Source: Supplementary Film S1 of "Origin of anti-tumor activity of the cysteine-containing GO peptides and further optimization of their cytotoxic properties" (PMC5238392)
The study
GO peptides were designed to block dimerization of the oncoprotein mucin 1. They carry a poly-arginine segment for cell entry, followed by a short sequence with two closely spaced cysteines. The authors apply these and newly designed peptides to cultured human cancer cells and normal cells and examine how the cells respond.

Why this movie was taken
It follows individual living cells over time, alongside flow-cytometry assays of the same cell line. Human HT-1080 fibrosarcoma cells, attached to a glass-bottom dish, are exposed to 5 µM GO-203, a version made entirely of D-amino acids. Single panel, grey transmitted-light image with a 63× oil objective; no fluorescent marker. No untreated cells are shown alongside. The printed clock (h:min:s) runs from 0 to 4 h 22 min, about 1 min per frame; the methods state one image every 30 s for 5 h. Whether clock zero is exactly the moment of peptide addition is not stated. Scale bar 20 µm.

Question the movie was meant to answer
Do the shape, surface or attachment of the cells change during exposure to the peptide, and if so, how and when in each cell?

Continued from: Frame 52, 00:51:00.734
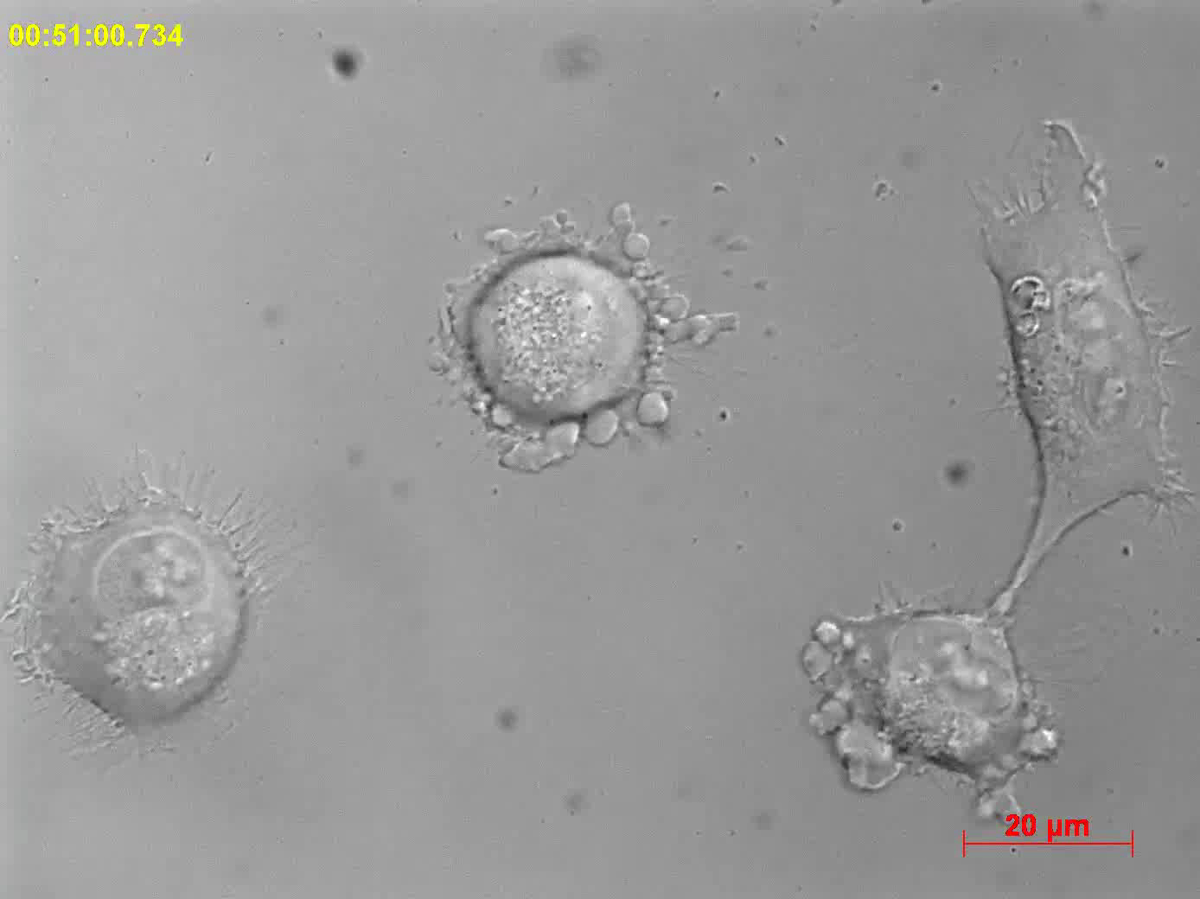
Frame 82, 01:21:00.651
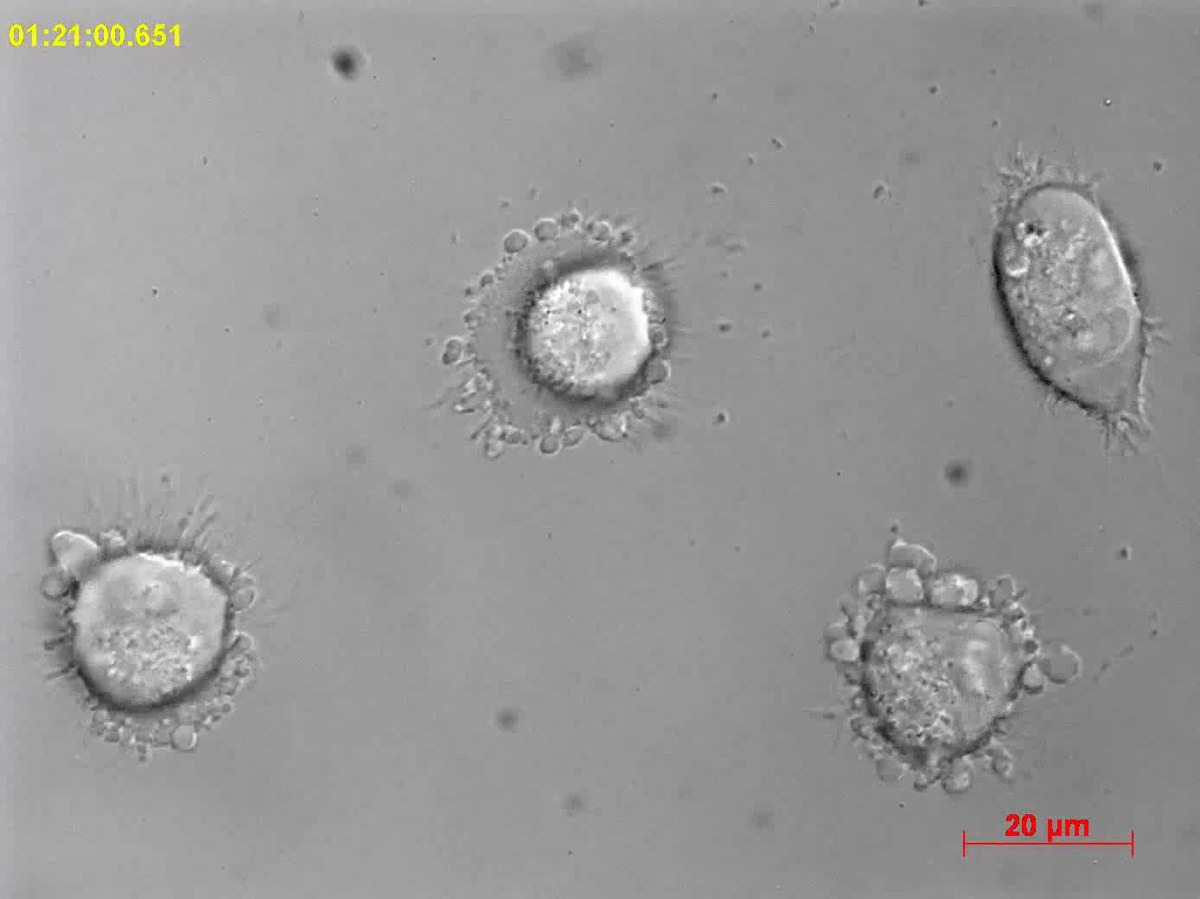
Contraction now dominates in all four cells, but they reach it through reversible swings rather than one steady collapse. The lower joined cell rounded up by 56 min and respread into a flat lamella by 66–71 min, its rim already budding new blebs, then contracted sharply between 73 and 74 min and has blebbed since. Its tether to the upper cell was lost within that same minute, probably because this contraction pulled it free. The upper cell had begun shortening by 63 min and put out single, short-lived blebs between 63 and 67 min. It is now a smooth, thick oval without blebs, its edge reduced to a short fringe.

The central cell's blebs shrank by 61 min and gave way to a thin, lopsided lamella by 71 min, so it could still respread. Its body then tightened over that sheet, and small blebs now line the rim.

The isolated cell contracted at about 57 min and blebbed for the first time, with small blebs along part of its margin until about 65 min. It then flattened briefly, and has contracted and blebbed again around much of its margin. Such switching probably reflects a shifting balance between Rac-driven protrusion and Rho/ROCK-driven contraction. Spread to every cell, it favours a common cause, such as peptide, though imaging stress remains possible.

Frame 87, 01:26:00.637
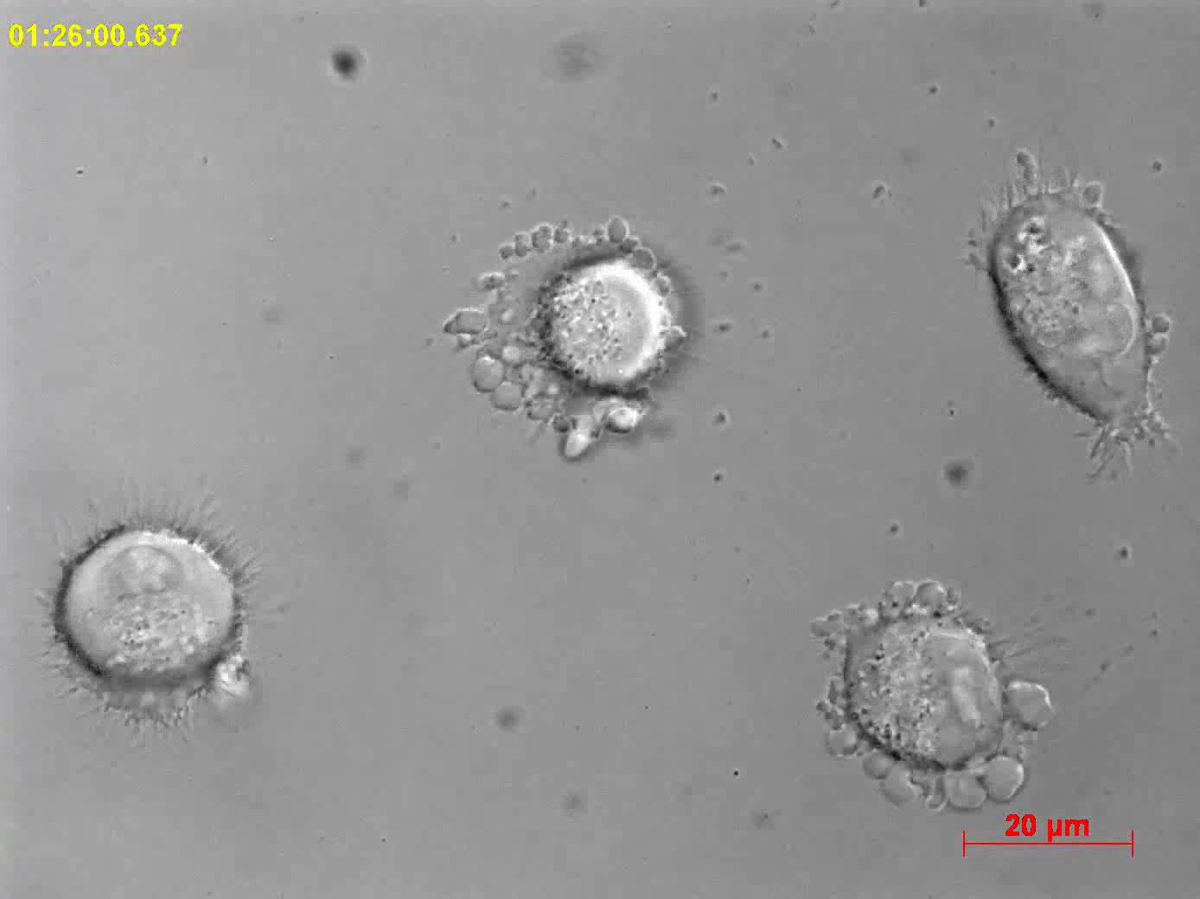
Blebbing has now returned to the last quiet cell, while the isolated cell has almost stopped blebbing without respreading. The upper cell, still a thick oval, bulged a rounded bleb from its right edge at 84 min, and by 86 min it carries small blebs there and at its top. It had earlier put out only single, brief blebs, so contraction is probably now rupturing membrane-cortex attachments at more than one site.

The isolated cell's blebs dwindled to a few by 84 min, leaving a smooth round dome fringed with short fibres and one projection rising out of focus. Its cortex has probably resealed to the membrane while still under tension; lower internal pressure is another possibility. Blebbing and rounding are therefore separable.

The central cell's thin sheet has broken up into bleb clusters, mostly on the left and below. Some reach above the focal plane and others form beaded, elongated chains, so its brief respreading is over. The lower cell's largest blebs, about 5 µm wide, shift around its margin from minute to minute. All four bodies remain intact and attached, so this is not yet evidence of death.

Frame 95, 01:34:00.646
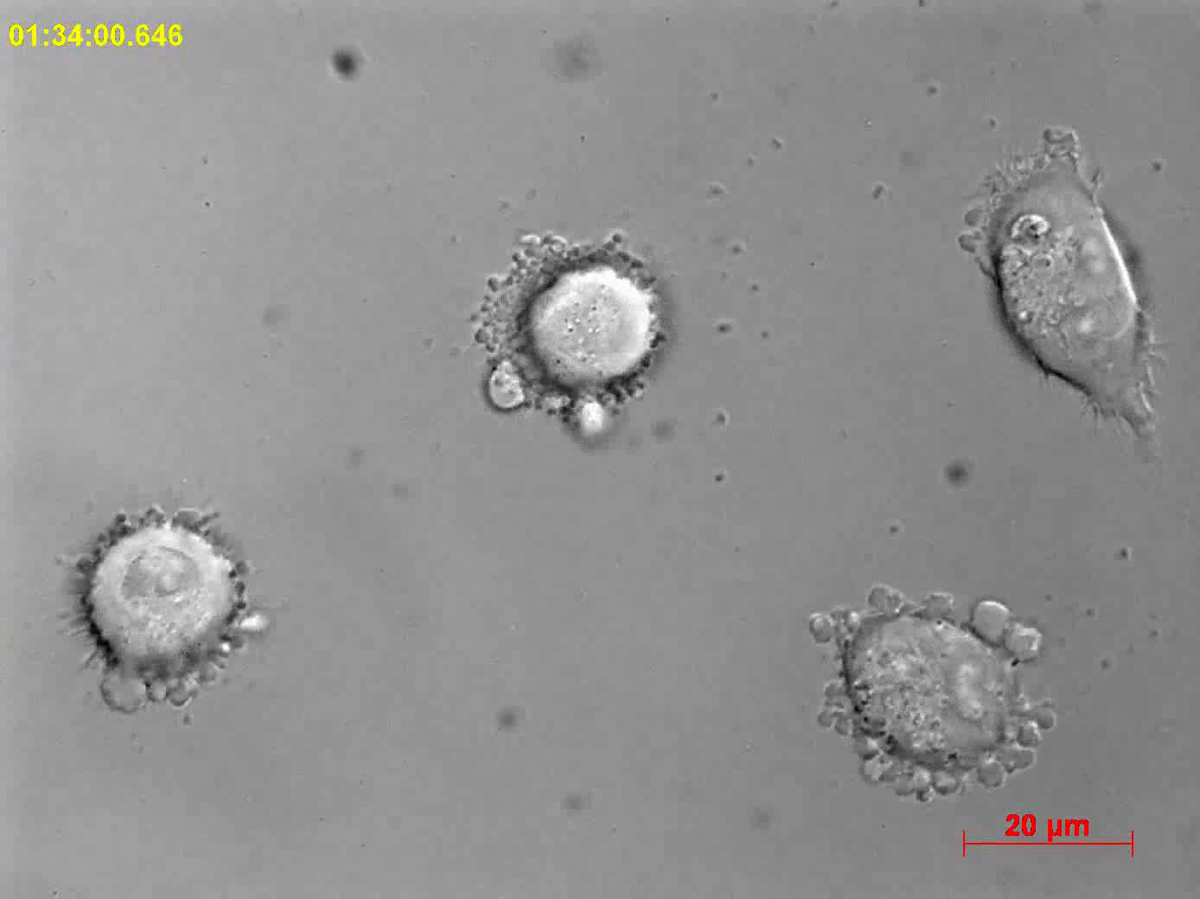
The isolated cell's quiet spell was a pause under load. It was still smooth at 87 min, but by 89 min several blebs, some about 5 µm wide, had burst from opposite sides, and by 90 min small blebs ringed it. Its body then shrank from about 20 to 16 µm across by 94 min. This favours a resealed cortex still under tension over lost pressure, with myosin probably pulling until membrane tore free again.

The central cell went the other way: large blebs, some out of focus, peaked around 90–91 min, then gave way to a tight collar of small knobs. One larger, granule-containing protrusion persists at its lower left, perhaps because cytoplasm and organelles flowed in.

The upper cell lost its right-edge blebs and drew out a pointed lower end, although small blebs have returned at its top and upper left. One of its vacuoles now looks more prominent, but a fainter neighbour persists, so fusion is not shown. The lower cell keeps blebbing around its margin. All four remain attached and mechanically active.

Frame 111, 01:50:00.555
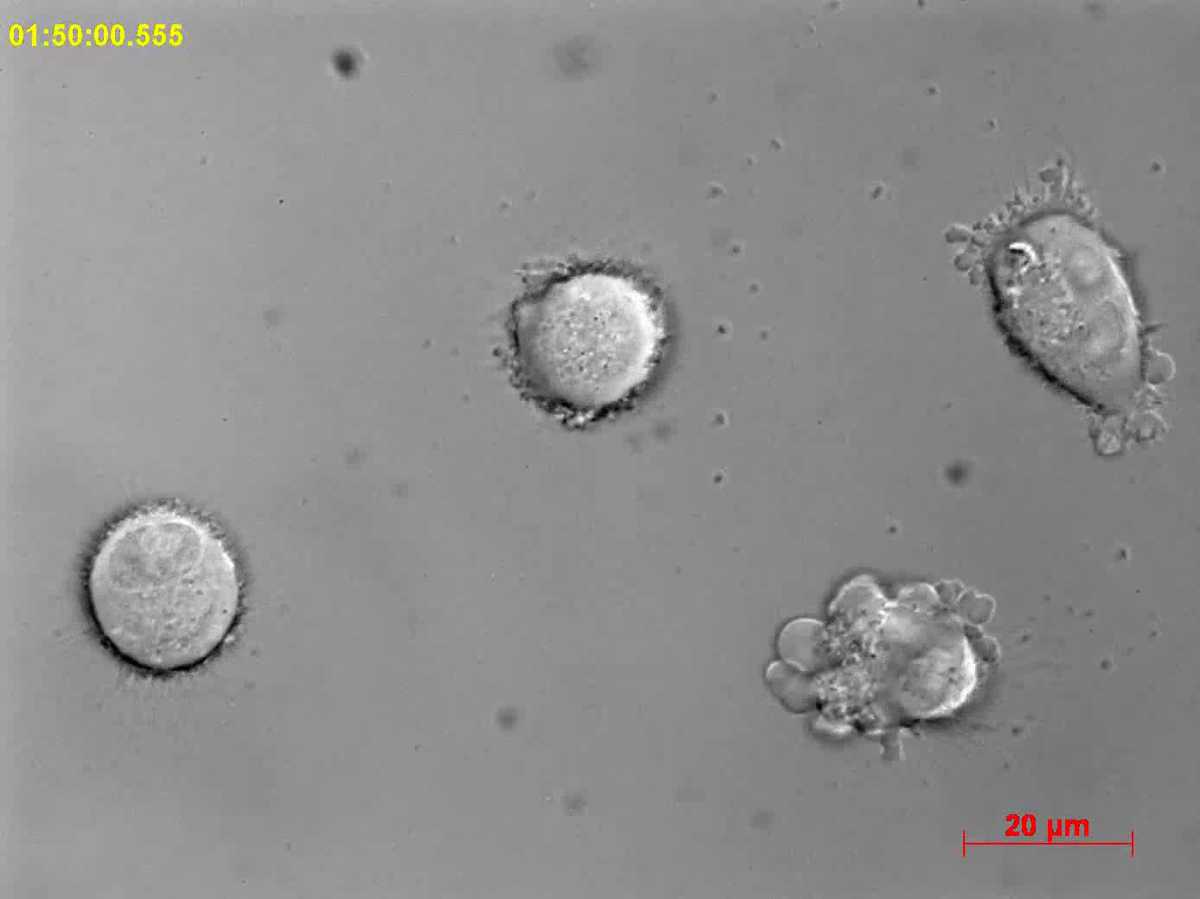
The lower cell has polarised its blebbing and is being squeezed into two domains. After 97 min its right edge drew in, leaving retraction fibres, while blebs enlarged on the opposite side; one was over 10 µm wide by 107 min and had been replaced by smaller lobes by 110 min. The blebbing flank is the side where its organelles already lay, with the nucleus in a smooth bulge behind. Uneven cortical tension probably sends cytoplasm into blebs at the weaker end, and the stiff nucleus may shield the other.

The isolated cell stopped blebbing almost completely by 99 min and has stayed round and smooth, slightly broader, with a clear nuclear outline. This quiet phase outlasts its previous pause; a resealed cortex, weakening contraction or slight swelling could explain it. The central cell also calmed: its granule-filled protrusion was withdrawn by about 99 min, so it was not lasting, and only tiny knobs remain.

The upper cell lost most blebs by 99 min, then shortened and blebbed from both ends. Blebbing thus subsides first in the two cells whose bodies domed first, yet none has visibly ruptured.

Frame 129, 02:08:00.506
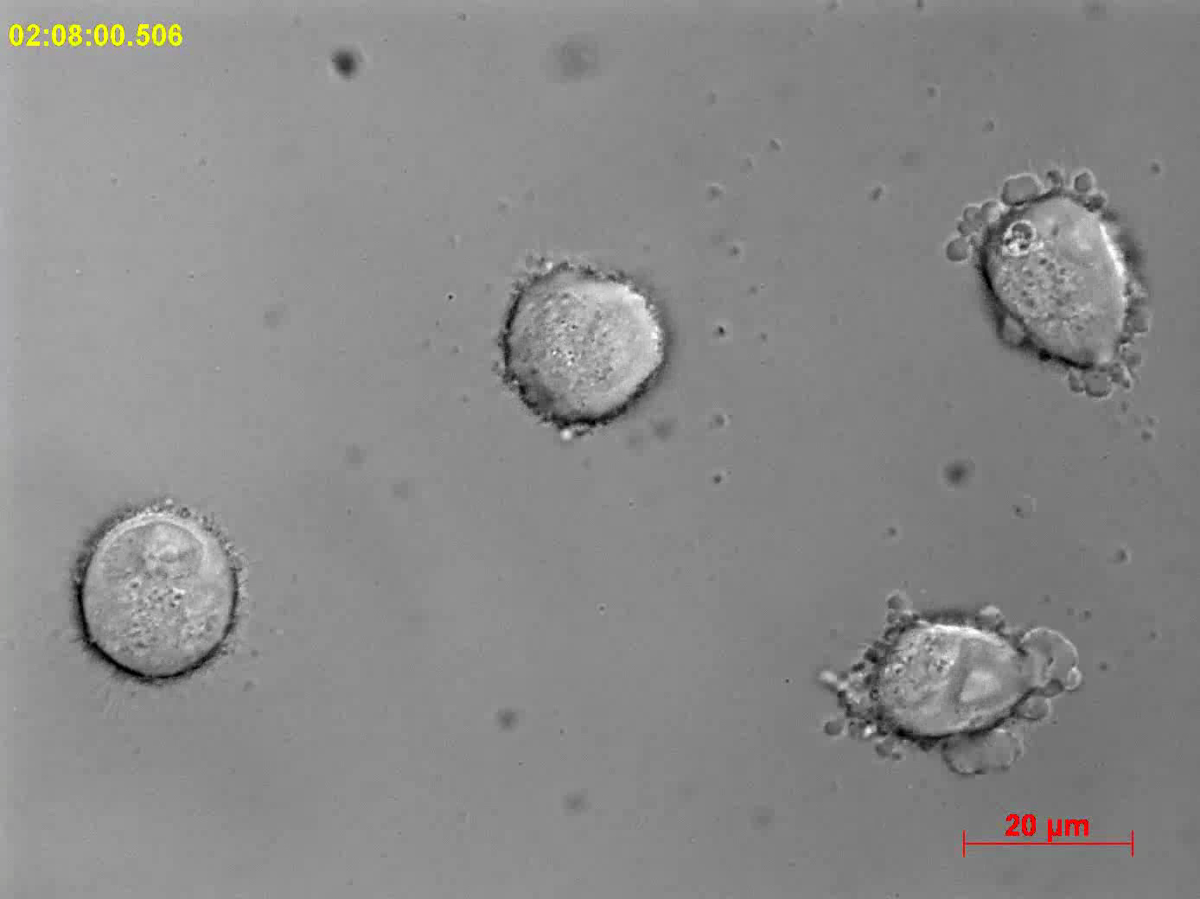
The lower cell's weak cortex has moved around its perimeter, so the polarity I described was temporary. Large blebs stayed on the organelle-rich flank until about 116 min, but by 119 min they had also broken out at the nuclear end. After a phase of blebbing all round, the largest now lie beside the nucleus and below, with small knobs on the old flank. The organelles have not followed, so the blebs do not set their position; the nucleus may simply confine them.

The upper cell let go of its pointed end between 116 and 119 min, leaving retraction fibres, and blebs spread around its shorter, rounder body. Lost anchorage probably allowed contraction to become more uniform.

The isolated cell remains round and almost bleb-free, about half an hour into its quiet phase. The central cell has kept only tiny knobs while its body has broadened modestly. Relaxing tension or slight swelling could explain this, but neither cell shows visible rupture.

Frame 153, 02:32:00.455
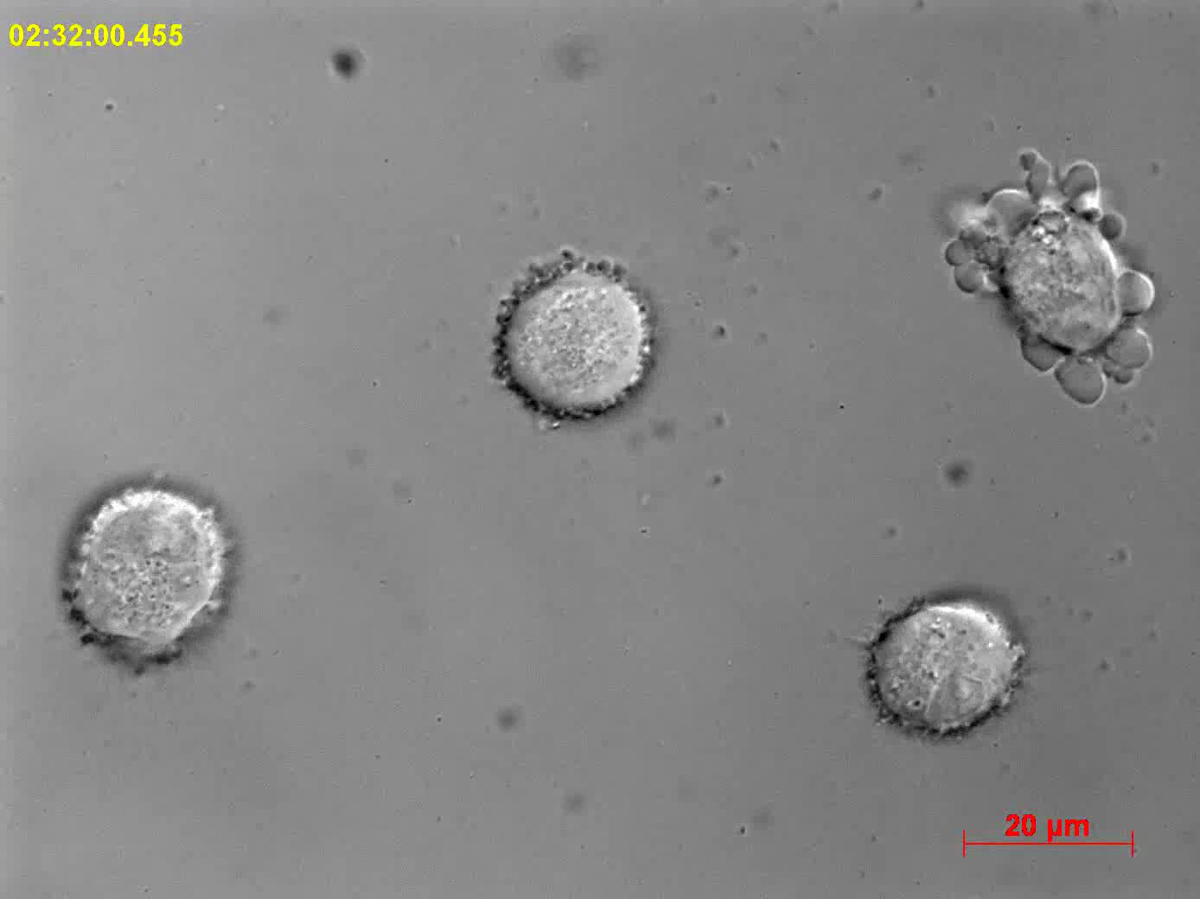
The lower cell has stopped large-scale blebbing abruptly, becoming the third to enter a quiet, rounded state. At 140 min it pushed out lobes on its left, including one about 10 µm wide; by 144 min these were gone, leaving a round body about 17 µm across with short spikes. It has stayed so, its nuclear and organelle-rich domains less separate. Because the blebs were absorbed without visible rupture, the cortex probably regained its hold on the membrane, or contraction and pressure fell.

The upper cell goes the opposite way: its blebs, modest until about 148 min, are now larger and rounder around a body shrunk to roughly 13 by 16 µm. Strong contraction is probably driving cytoplasm into them.

The central cell has also tightened within a denser collar of knobs, reversing the broadening that I suggested might be relaxation or swelling. The isolated cell's nearly 50-minute quiet phase is ending, with small knobs now on its rim. The rim itself is blurring while its neighbours stay sharp, so the cell may be rounding up further over a smaller base. Quiet therefore need not mean the end of surface activity.

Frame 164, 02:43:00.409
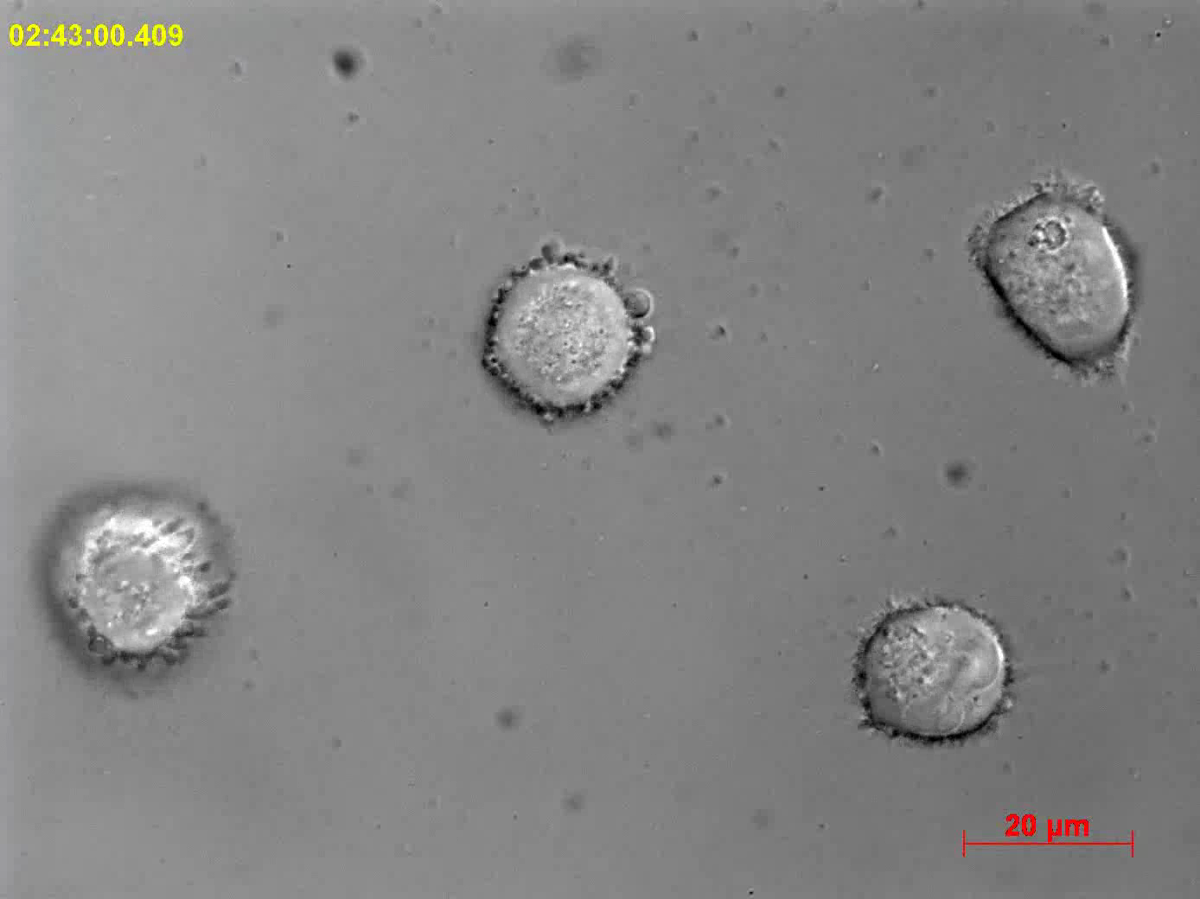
The upper cell has abruptly stopped its large-scale blebbing, so all four cells have now passed through such a switch. Its crown of blebs was gone by 154 min, without visible rupture, leaving a smooth body with short fringes at both ends that has broadened to roughly 17 by 20 µm. Absorbed bleb contents probably returned to the body as the cortex recaptured the membrane, perhaps as contraction eased. Its vacuole persists.

The isolated cell is probably rising off the glass on a shrinking base. From about 156 min its sharply focused section narrowed beneath a blurred, overhanging rim, while stubby, finger-like projections lengthened along its right and lower sides. The other cells stay in focus, which supports real lifting over a focus change. It has not floated away.

The central cell's knobs enlarge, with one bleb about 3 µm wide by 163 min, showing its cortex can still yield. The lower cell stays quiet, its nuclear and organelle-rich domains distinct again.

